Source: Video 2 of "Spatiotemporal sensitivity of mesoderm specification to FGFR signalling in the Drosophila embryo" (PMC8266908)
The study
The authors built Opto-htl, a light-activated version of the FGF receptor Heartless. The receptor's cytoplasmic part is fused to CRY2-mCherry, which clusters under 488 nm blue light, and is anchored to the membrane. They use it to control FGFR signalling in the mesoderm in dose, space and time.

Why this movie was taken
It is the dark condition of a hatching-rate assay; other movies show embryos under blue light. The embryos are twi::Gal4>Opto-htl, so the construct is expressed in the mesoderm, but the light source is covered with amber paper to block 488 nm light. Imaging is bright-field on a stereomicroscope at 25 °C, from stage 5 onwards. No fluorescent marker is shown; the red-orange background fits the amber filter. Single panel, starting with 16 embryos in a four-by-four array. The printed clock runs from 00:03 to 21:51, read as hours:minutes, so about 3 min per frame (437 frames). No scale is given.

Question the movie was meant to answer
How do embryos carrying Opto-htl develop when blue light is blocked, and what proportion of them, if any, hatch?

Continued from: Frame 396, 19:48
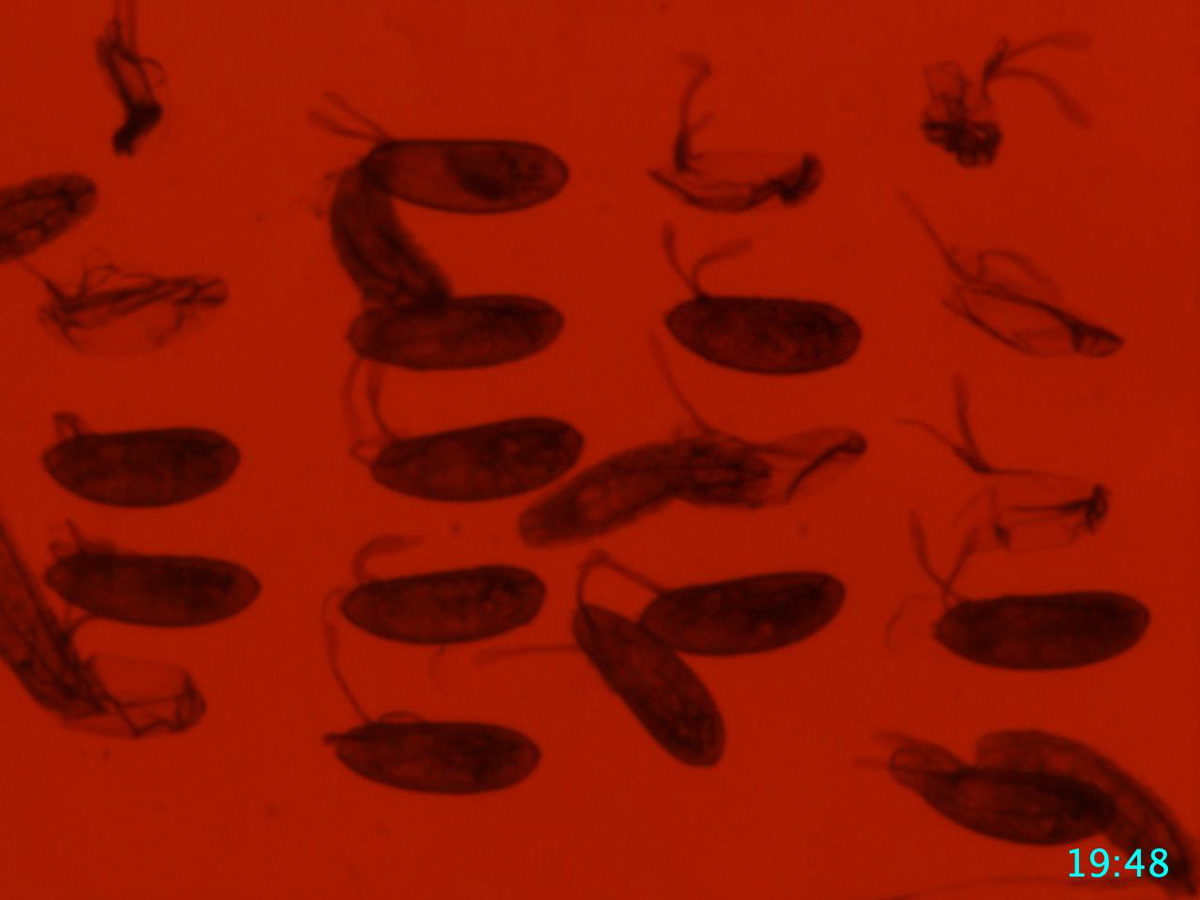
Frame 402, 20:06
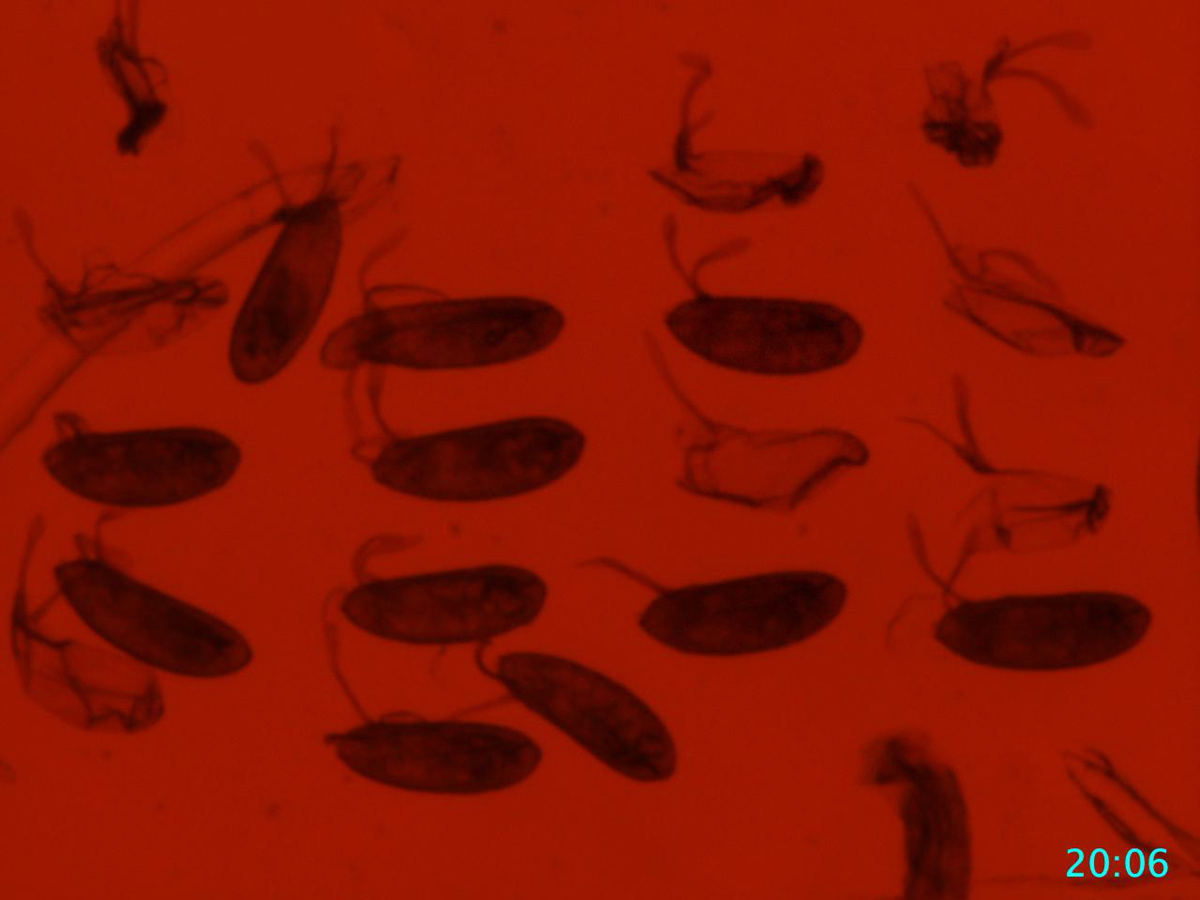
Two half-emerged larvae finish hatching, and two more embryos are emerging. The third-row larva curls over its shell at 19:51 and has left by 19:54, while the first of the fifth row is free by 19:51. The last fifth-row embryo keeps its front end pushed out from 19:51 to 19:57 while a neighbouring larva shifts it, and it is out of view by 20:00, so its exit cannot yet be counted. In the second embryo of the second row, the front end pushes through by about 20:03 and changes shape over the next frames, suggesting an active larva working its way out, with the trunk still enclosed.

The hatchlings bend, straighten and cross the array, moving unhatched neighbours. The second first-row embryo is tilted beside a passing larva at 20:03 and swung round by 20:06, its shell intact and yolk still compact. Even this handling does not start it hatching.

Eight have hatched, one is visibly emerging, ten remain enclosed and one was emerging when lost from view. Repeated vigorous crawling further supports functional body-wall muscle without blue light.

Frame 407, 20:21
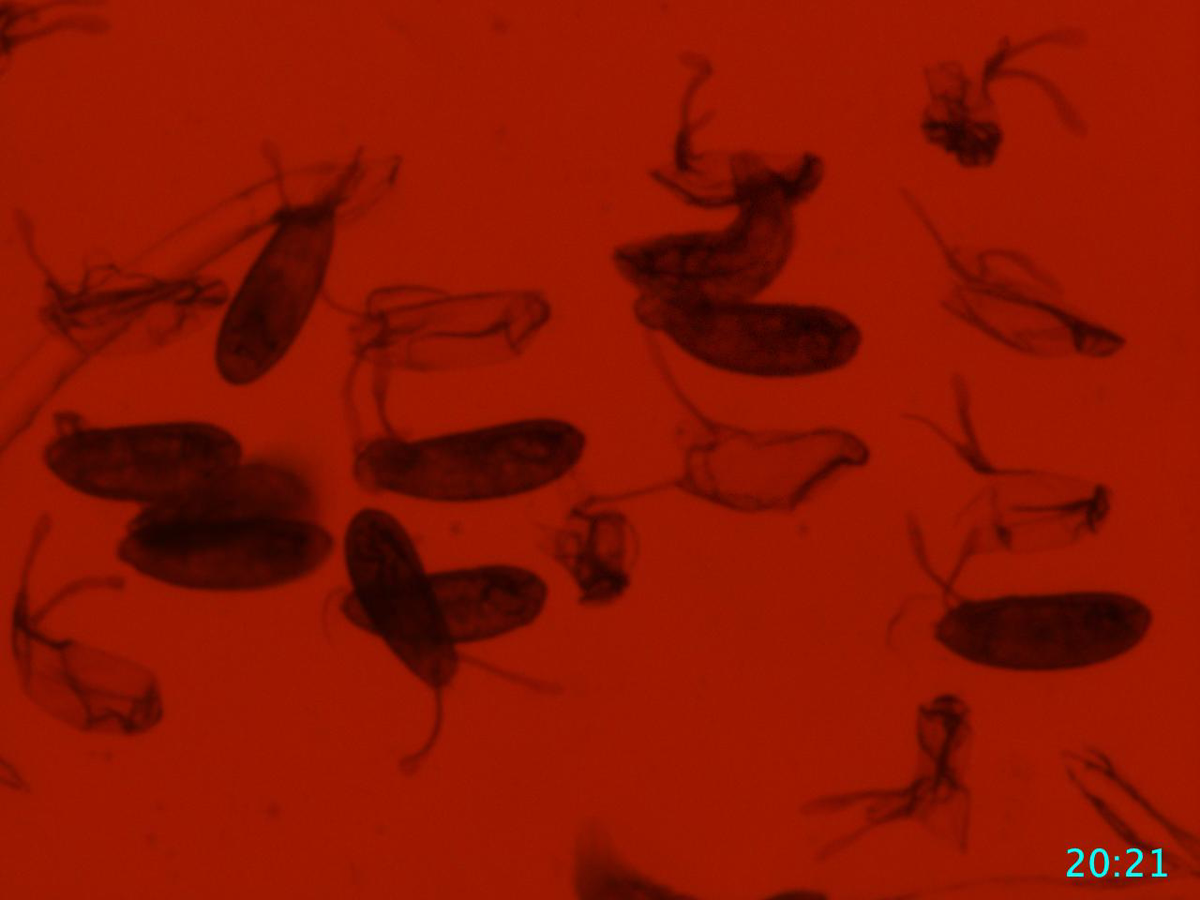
Hatching reaches eleven of the twenty embryos, and how long emergence takes varies between animals. A crumpled shell with dorsal appendages appears near the last fifth-row position at 20:09. At that moment every other embryo or shell is accounted for, so it belongs to the animal that was emerging when it left view. The second of the second row is half out at 20:09 and gone by 20:12. The third of the fourth row is sealed at 20:12, protrudes and bends by 20:15 to 20:18, and by 20:21 leaves a crumpled shell dragged from its place. The second of the third row pushes its front end out from 20:09, yet its trunk is still inside; the protruding end bends and then shortens by 20:21. That suggests an active larva alternately pushing and drawing back.

The third of the second row may be starting to bulge, but a larva lies against it. Crawling hatchlings are probably what shoved several fourth- and fifth-row embryos together, beginning with the third of the fifth row, which lies over the second of the fourth from 20:09. More than half the set has now hatched without blue light, further evidence against widespread lethality from the unlit construct.

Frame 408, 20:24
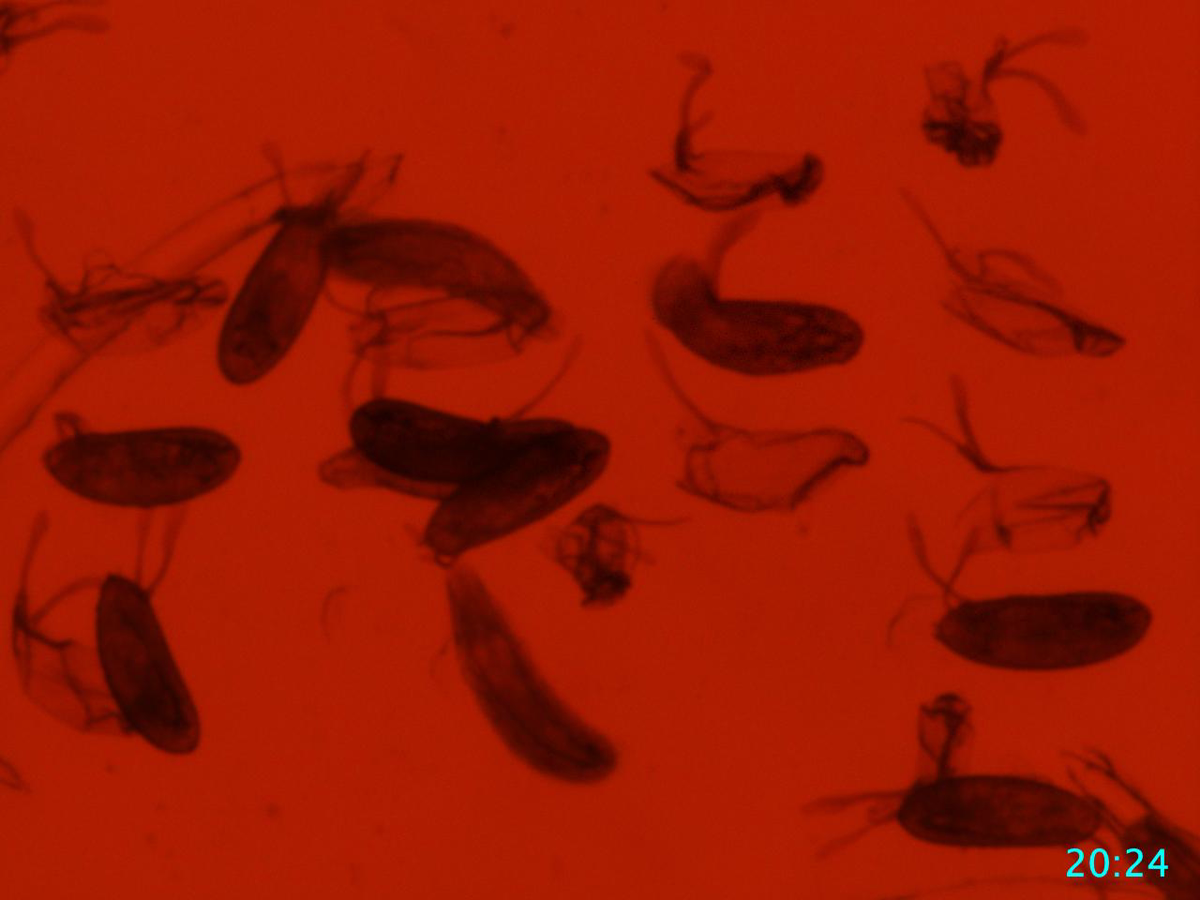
The third second-row embryo is now hatching: its front end pushes out past the anterior end and curls dorsally, while the dense trunk stays in the shell. Probably mouth hooks have torn the shell and peristaltic contractions are driving the head end through first.

The second third-row animal has probably finished emerging. Only a pale, wrinkled end shows at its place, beneath two displaced embryos that still look filled. Two tapered, free larvae lie among the embryos, and crawling hatchlings have probably scattered the packed fourth- and fifth-row group within three minutes.

A filled embryo has also appeared beside the crumpled shell at the last fifth-row position. That shell already belongs to the animal that hatched there, so the newcomer is most likely one of the four displaced fourth- and fifth-row embryos; the other three are the two lying together and one beside the first fifth-row shell. Eight bodies thus remain in shells, including the one now emerging. Eleven of twenty have certainly hatched and the second third-row animal probably makes twelve; continued vigorous movement still fits working body-wall muscle without blue light.

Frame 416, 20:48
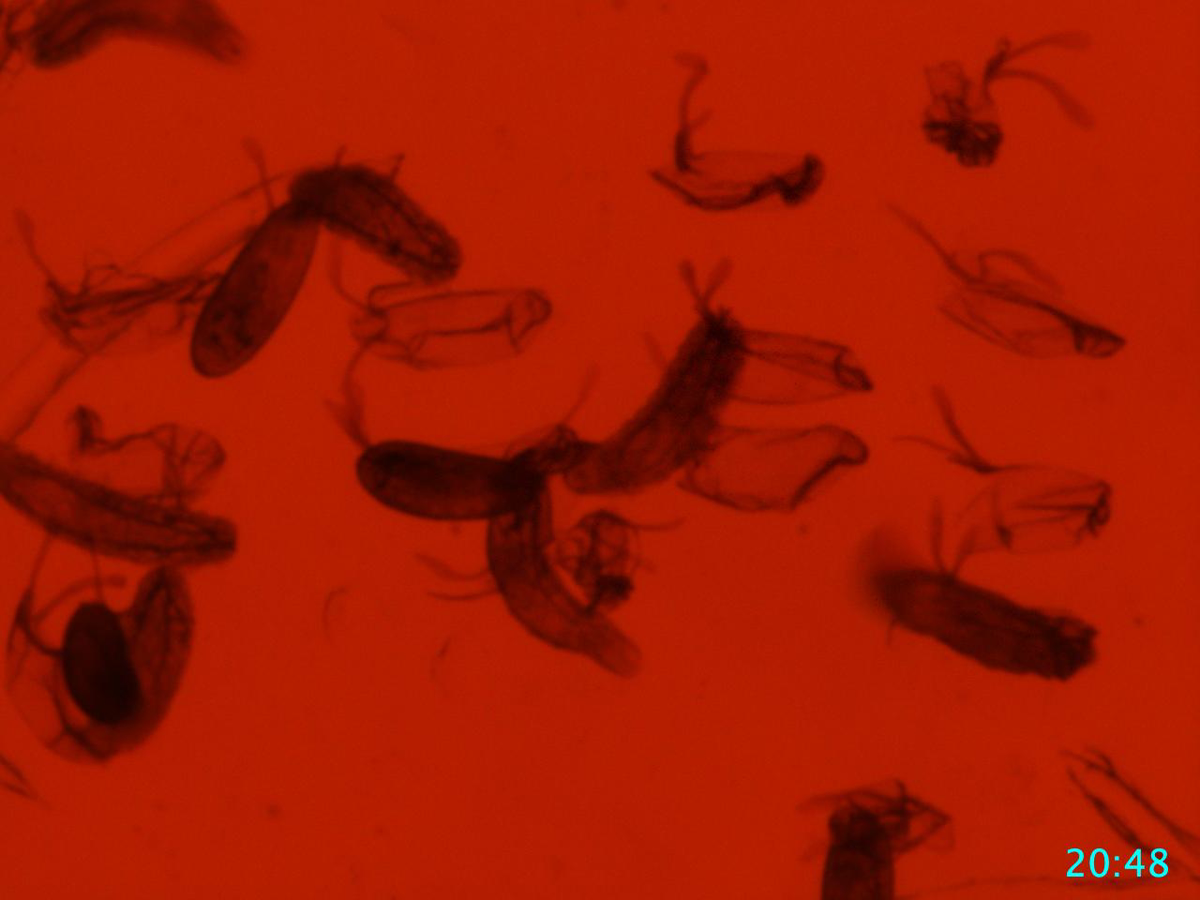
Hatching continues, with fourteen of the twenty embryos probably out and two more emerging. The third of the second row draws its protruding end back at 20:27, then has left an empty shell by 20:30. That again suggests an active larva advancing and retreating before its final push. The first of the third row is sealed at 20:36, its front end appears to push out at 20:39, partly under a passing larva, and only a crumpled shell remains by 20:45.

Among the clustered embryos, the slanted one bulges at its anterior end, marked by its dorsal appendages, from about 20:39 to 20:45, and by 20:48 a long, bent larva extends from its place. The last of the fourth row changes from a smooth, filled embryo to a blurred, protruding body over a puckered shell within three minutes, so it is emerging too. The pale, wrinkled end at the second third-row position no longer shows by 20:42, and nothing filled remains there except a displaced neighbour, which supports its having hatched.

Four embryos remain enclosed: the second of the first row, one in the central cluster, one beside the first fifth-row shell and one at the field edge. Hatching by most of the set without blue light further limits any lethal effect of leaky Opto-htl.

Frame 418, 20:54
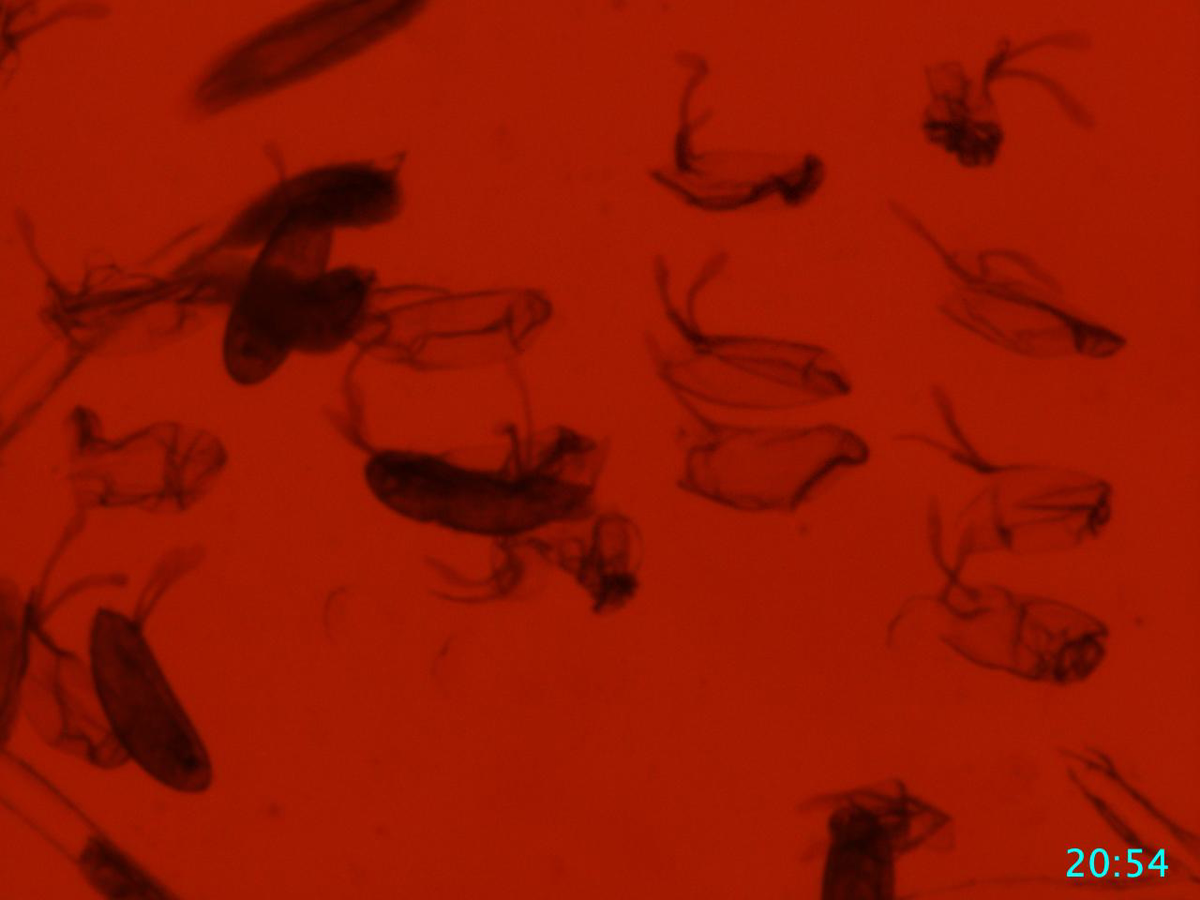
Two animals complete hatching, bringing the probable total to sixteen. The last of the fourth row, emerging at 20:48, has left a transparent, crumpled shell by 20:51. The slanted animal of the central cluster has also gone by then, leaving only a thin crumpled shell beside its neighbour. The first exit took no more than one or two frames, while the slanted animal protruded for about ten minutes beforehand, so emergence time again varies.

Four embryos are still enclosed. The one in the central cluster is next: it is smooth until 20:48, but by 20:54 a pale extension projects from the end that carried its dorsal appendages, so its head end is probably coming out. The one beside the first fifth-row shell keeps a filled, smooth outline with its dorsal appendages attached, and the one at the field edge is unchanged. The second first-row embryo is intact while larvae move over it.

Larvae that covered several shells have moved away within three minutes, consistent with active crawling on working body-wall muscle.

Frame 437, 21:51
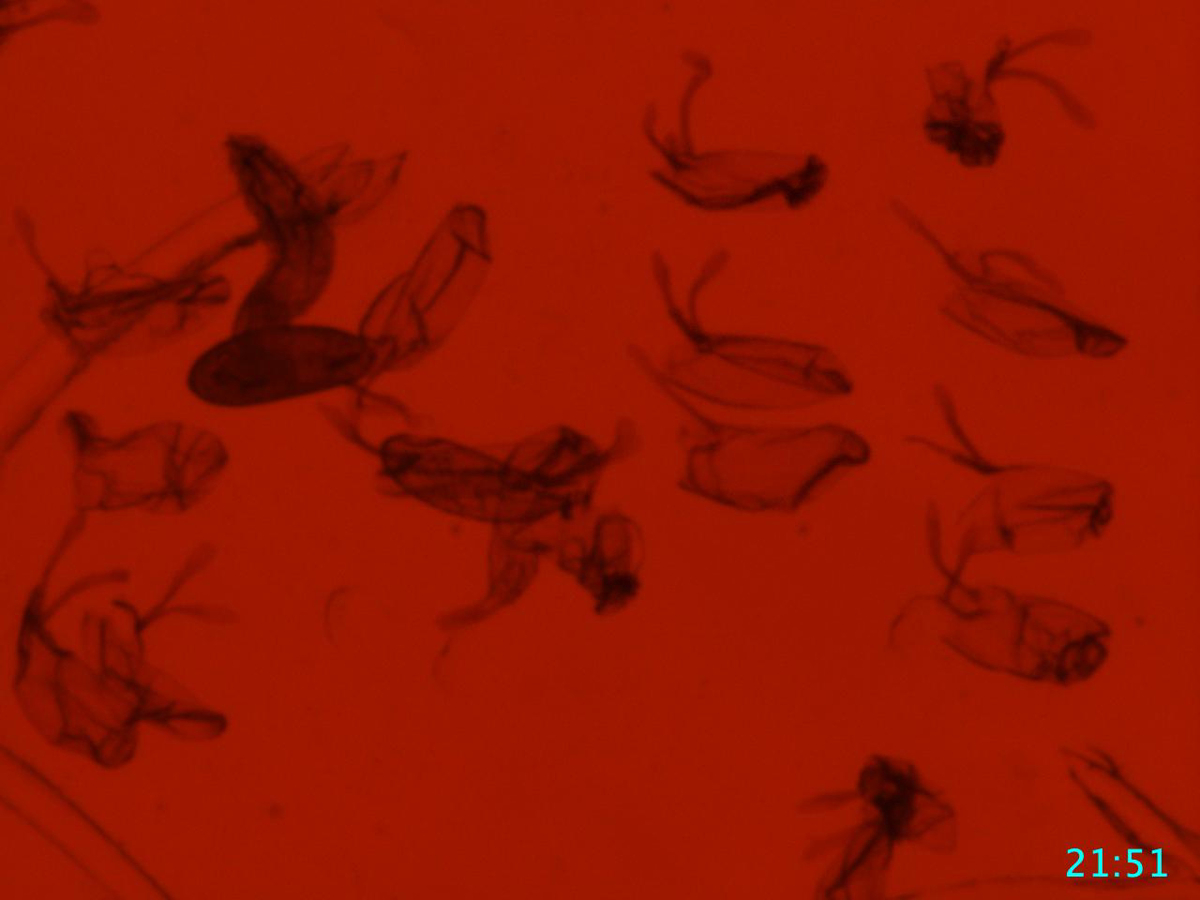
Three more animals hatch, bringing the tally to nineteen of twenty. The clustered embryo's front end lifts out at 20:57, its shell is empty by 21:00, and the larva lies arched over it until it leaves by 21:09. The animal beside the first fifth-row shell stays filled until 21:39 and has left crumpled membrane by 21:42, so its exit took less than one frame interval. The animal at the lower field edge empties its shell over the same three minutes, its larva lying alongside. Nineteen empty shells can now be matched to the starting set, though those in the central cluster overlap.

One embryo remains enclosed at the end: the second of the first row. It keeps a full, smooth outline, and its turns at 21:15 and 21:51 are probably pushes from crawling larvae. It gastrulated and formed a lobed gut like its neighbours, but stopped moving at about 15:45 and never showed an extended tracheal trunk, so late arrest is likelier than simple delay. Its yolk has since loosened, which could be slow residual activity, handling or decay.

Nearly all Opto-htl embryos thus complete embryogenesis and hatch without blue light, so unlit receptor is not broadly lethal. Subtle muscle or heart defects remain possible, and any effect of activation needs the lit embryos.

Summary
Twist-expressing cells form the embryo's mesoderm, and in wild type Heartless helps them spread and later form heart and muscle. Here they should also carry Opto-htl, which should stay largely silent without blue light. Most embryos began as blastoderms with a clear peripheral layer around the yolk, while three third-row embryos were already gastrulating (00:03). The others lost their rims between about 00:18 and 01:39, with cephalic furrows, dorsal folds and germ-band extension visible in several. Germ-band retraction followed, clearest in the second first-row embryo at about 05:30 to 06:45. From about 07:15 the yolk compacted as the midgut probably enclosed it. It became lobed from about 10:27, then irregular or curled (14:06 to 16:51), as expected if visceral muscle was constricting and looping the gut. Movement rose from about 12:00 and became bursts in nineteen embryos; tracheae began to fill with gas at about 15:42. Hatching began at 18:15 to 18:21, reached four of twenty by 19:18 and eleven by 20:21, and nineteen by 21:42. Hatchlings bent, crossed the array and pushed neighbours, which implies working body-wall muscle and motor circuits. Mesoderm spreading, receptor activity and heart function were never visible.

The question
Shielded from blue light, nearly all embryos develop through an apparently normal sequence and hatch: nineteen of twenty (95%). The count includes two exits inferred from shells and elimination: the last fifth-row animal, which finished off view, and the second third-row animal, which finished beneath displaced neighbours. Only the second first-row embryo is still enclosed at 21:51. The first emergence (18:21), the eleven hatched by 20:21 and the empty shells (21:51) show it; the 16 embryos at 00:03 became 20 by 00:09. Hatching makes strong harm from leaky receptor unlikely, but subtle muscle or heart defects remain possible. This movie alone cannot show what activation does or whether the rate is wild-type. In the study's companion movie of Opto-htl embryos under blue light, all twenty are still in their shells at its last frame (29:57), although most show gas-filled tracheae.

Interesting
First, hatching time is only loosely tied to developmental age. The three third-row embryos gastrulated first, yet they left at about 18:24, 19:54 and probably 20:24. The first of the fifth row lost its rim at about 01:18 and was free by 19:51, while the second of the second row lost its rim at 00:18 and hatched at 20:12. Readiness to hatch may have its own control. I am fairly confident of the mismatch; measuring intervals from gastrulation and tracheal filling to hatching in many isolated embryos would test it.

Second, the one failure is late and abrupt. The second first-row embryo developed in step with its neighbours, then lost detectable movement at about 15:45, never showed an extended gas-filled trunk and did not hatch. Gas filling needs differentiated somatic muscle (PMC4736026), so a muscle defect could explain this, but so could damage or chance death; one embryo cannot link it to Opto-htl. Larvae also pushed it repeatedly, so contact alone does not trigger hatching. Counting such embryos among unlit Opto-htl and wild-type siblings would test for leakiness.

Third, some larvae pushed out and drew back, as at 20:27 in the third second-row animal, while others left within one or two frames. Shell strength or motor vigour could differ. I am moderately sure; faster imaging and comparison with wild type would show whether mild muscle weakness contributes.

